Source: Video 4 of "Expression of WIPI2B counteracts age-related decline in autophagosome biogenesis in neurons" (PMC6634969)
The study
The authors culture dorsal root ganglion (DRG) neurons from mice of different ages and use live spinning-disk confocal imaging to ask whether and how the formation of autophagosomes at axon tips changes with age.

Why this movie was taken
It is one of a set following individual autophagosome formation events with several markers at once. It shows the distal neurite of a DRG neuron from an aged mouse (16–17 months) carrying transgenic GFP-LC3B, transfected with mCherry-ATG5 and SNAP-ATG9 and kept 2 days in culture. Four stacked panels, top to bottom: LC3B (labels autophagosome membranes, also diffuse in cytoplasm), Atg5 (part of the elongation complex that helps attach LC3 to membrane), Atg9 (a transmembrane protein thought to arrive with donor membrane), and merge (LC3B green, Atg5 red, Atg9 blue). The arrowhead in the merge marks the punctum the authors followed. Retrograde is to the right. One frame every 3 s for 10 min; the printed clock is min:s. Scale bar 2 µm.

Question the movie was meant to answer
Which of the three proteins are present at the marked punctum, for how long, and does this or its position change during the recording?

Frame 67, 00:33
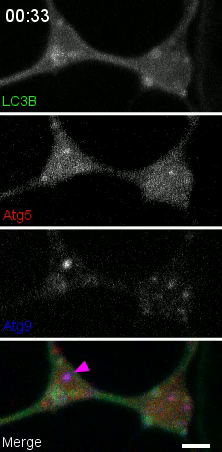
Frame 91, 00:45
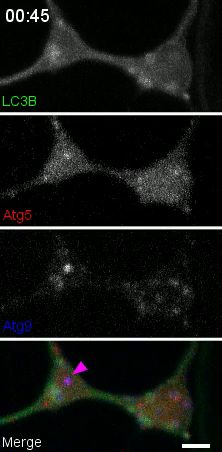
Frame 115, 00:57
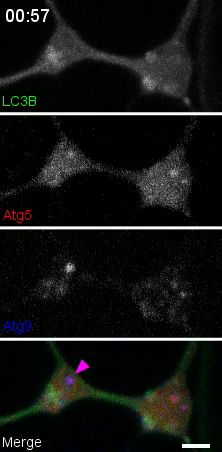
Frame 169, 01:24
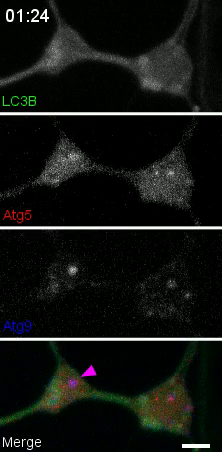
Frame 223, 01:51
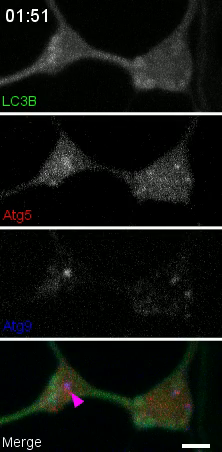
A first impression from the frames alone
An unmarked Atg5-Atg9 site gains LC3B only after minutes, so a long early dwell need not mean a permanent stall. Frames: an Atg5 punctum coincides with a small Atg9 punctum in the proximal swelling from about 00:33 and can be followed, with some rearrangement, past 03:27. A discrete LC3B spot coincides with it from about 03:39 to about 05:12, and the merged spot changes from Atg5-Atg9 to a three-marker signal around 03:12-04:09. Established knowledge: Atg9 and Atg5 are thought to act before LC3 becomes visible on membrane. Inference: this could be a slow but productive phagophore in the same cytoplasm as the marked LC3B-free site. If so, the lag from Atg5 to LC3B varies widely between sites in one aged neurite, and sites called stalled may include slow ones. Weak points are the continuity of the pair through several neighbouring puncta, and a possible chance overlap with a larger LC3B patch.

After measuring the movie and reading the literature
One stuck autophagosome site gains LC3B late
In one old mouse's nerve ending, one of three autophagosome-forming sites holding Atg5 and Atg9 came to carry a small LC3B spot after minutes, but nothing shows that it went on to become a finished autophagosome.

What cannot be tested comes first: whether P1 ever becomes an autophagosome, and whether its LC3B is attached to its own membrane. Its identity is lost after about 5:06, and no closure or WIPI2 marker was imaged.

Autophagosomes form at axon tips when early factors such as Atg5 assemble on a membrane and LC3B is then attached. In aged neurons the source paper finds that most such sites hold early factors and Atg9 for minutes without LC3B. The first reader noticed an unmarked site in this neurite that seemed to gain LC3B late.

The pixels support this for 1 of 3 tracked sites. P1 carries Atg5 and Atg9 from about 0:30 and can be followed past a 0.7 um jump at 3:36. Its LC3B excess rises from 4 grey levels at 1:12-2:00 to 17.5 at 3:39-4:24 while Atg5 stays level. Over the whole track an independent LC3B peak lies on P1 in 49% of acquisitions, against 11% for displaced copies, none of 2,500 reaching that value. The same test is negative for the other two sites and positive for Video 3's productive site.

Several results weaken the simple story. The rise is gradual from about 2:00, beside an LC3B patch. A separate LC3B blob had overlapped P1 at 0:42-1:12, so the lag is not a single number. By 4:36-5:03 the peak no longer sits on P1 above chance. None of three marked stalled sites in Videos 5-7 repeats it clearly. Docking of an existing LC3B vesicle remains a real alternative.

The step to slow but productive is not shown. Video 3's site gains LC3B within about half a minute and loses Atg5 by about 100 s. P1 keeps Atg5 and Atg9, and its LC3B spot neither enlarges nor persists at full strength. It resembles a stalled site carrying LC3B, though its secure track, about 4.6 min, is just under the paper's 5 min limit.

The paper partly contains this. Its text stresses failure to recruit LC3B, but 21.1% of stalled sites in control aged neurons are counted GFP-LC3B-positive, and LC3B recruited by adding LC3A did not resolve the stall. Its mean trace for four stalled Atg5 sites has an LC3B hump at about 100-280 s. What is left is one time-resolved example with Atg9 kept and two negative neighbours.

Conclusion: a real event at one site and a caution that LC3B absence is not absolute at long-lived sites, of a kind the paper already counts.

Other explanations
1. An existing LC3B vesicle, or a fragment of the adjacent patch, docks on P1 and travels with it. For: patch beside P1 from 2:00, transient overlap at 0:42-1:12, later offset and dimming. Against: gradual rise; close co-movement for about 1 min. 31%. Not separable from local lipidation in this movie.
2. Slow but productive phagophore (first reader). For: LC3B rises while Atg5 and Atg9 are already there. Against: in the paper productive sites lose Atg5 over about 100 s and almost none carry Atg9; P1 keeps both, shows no growth or ring, and LC3B falls while Atg5 stays. Fate lost after about 5:06. 12%.
3. Chance overlap or tracking swap. Against: 0 of 2,500 displaced tracks over the whole track, and continuity checked acquisition by acquisition. 2%.
4. Bleed-through or display scaling: excluded by P2 and P0.

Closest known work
PMC6634969 (source, opened; the only paper opened and the nearest): same preparation; reports a fraction of stalled sites that is LC3B-positive and plots a transient LC3B hump in the stalled mean. What is left as new: one time-resolved site, with Atg9 kept throughout and two LC3B-free sites beside it as controls. Abstract openings only, not opened: PMC4104028 (WIPI2 recruits Atg12-5-16L1 for LC3 conjugation), PMC7337497 (in vitro, membrane-targeted E3 without WIPI2 does not support LC3 lipidation; fits Atg5 present without LC3), PMC11387628 (WIPI2b phosphorylation and phagophore recruitment). None of these openings describes late LC3B gain at an Atg9-retaining neuronal site; four searches are too few to claim absence.

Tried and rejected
Bleed-through: rejected. Chance overlap: rejected for the whole track and 3:39-4:36; not rejected within 1:12-2:00 or 4:36-5:03 alone. Clean onset at 3:39: rejected. First automatic P2 track jumped onto P1 and was redone with exclusion; one control script failed. First cross-movie test used guessed panel offsets and failed its positive control; the registered repeat still gave only p = 0.09 for Video 3 in 1-min windows because Atg5 leaves the site; restricting to the Atg5-bright period passed. A later bright LC3B+Atg5 spot without Atg9 (about 6:06-6:30) looks like a separate object from the left edge and was not counted as P1's outcome, but identity there is not certain. The Atg9 panel fades strongly, so late Atg9 is judged against local background only. Cannot be run here: membrane closure, LC3 lipidation, WIPI2 presence, longer follow-up, site counts by age.

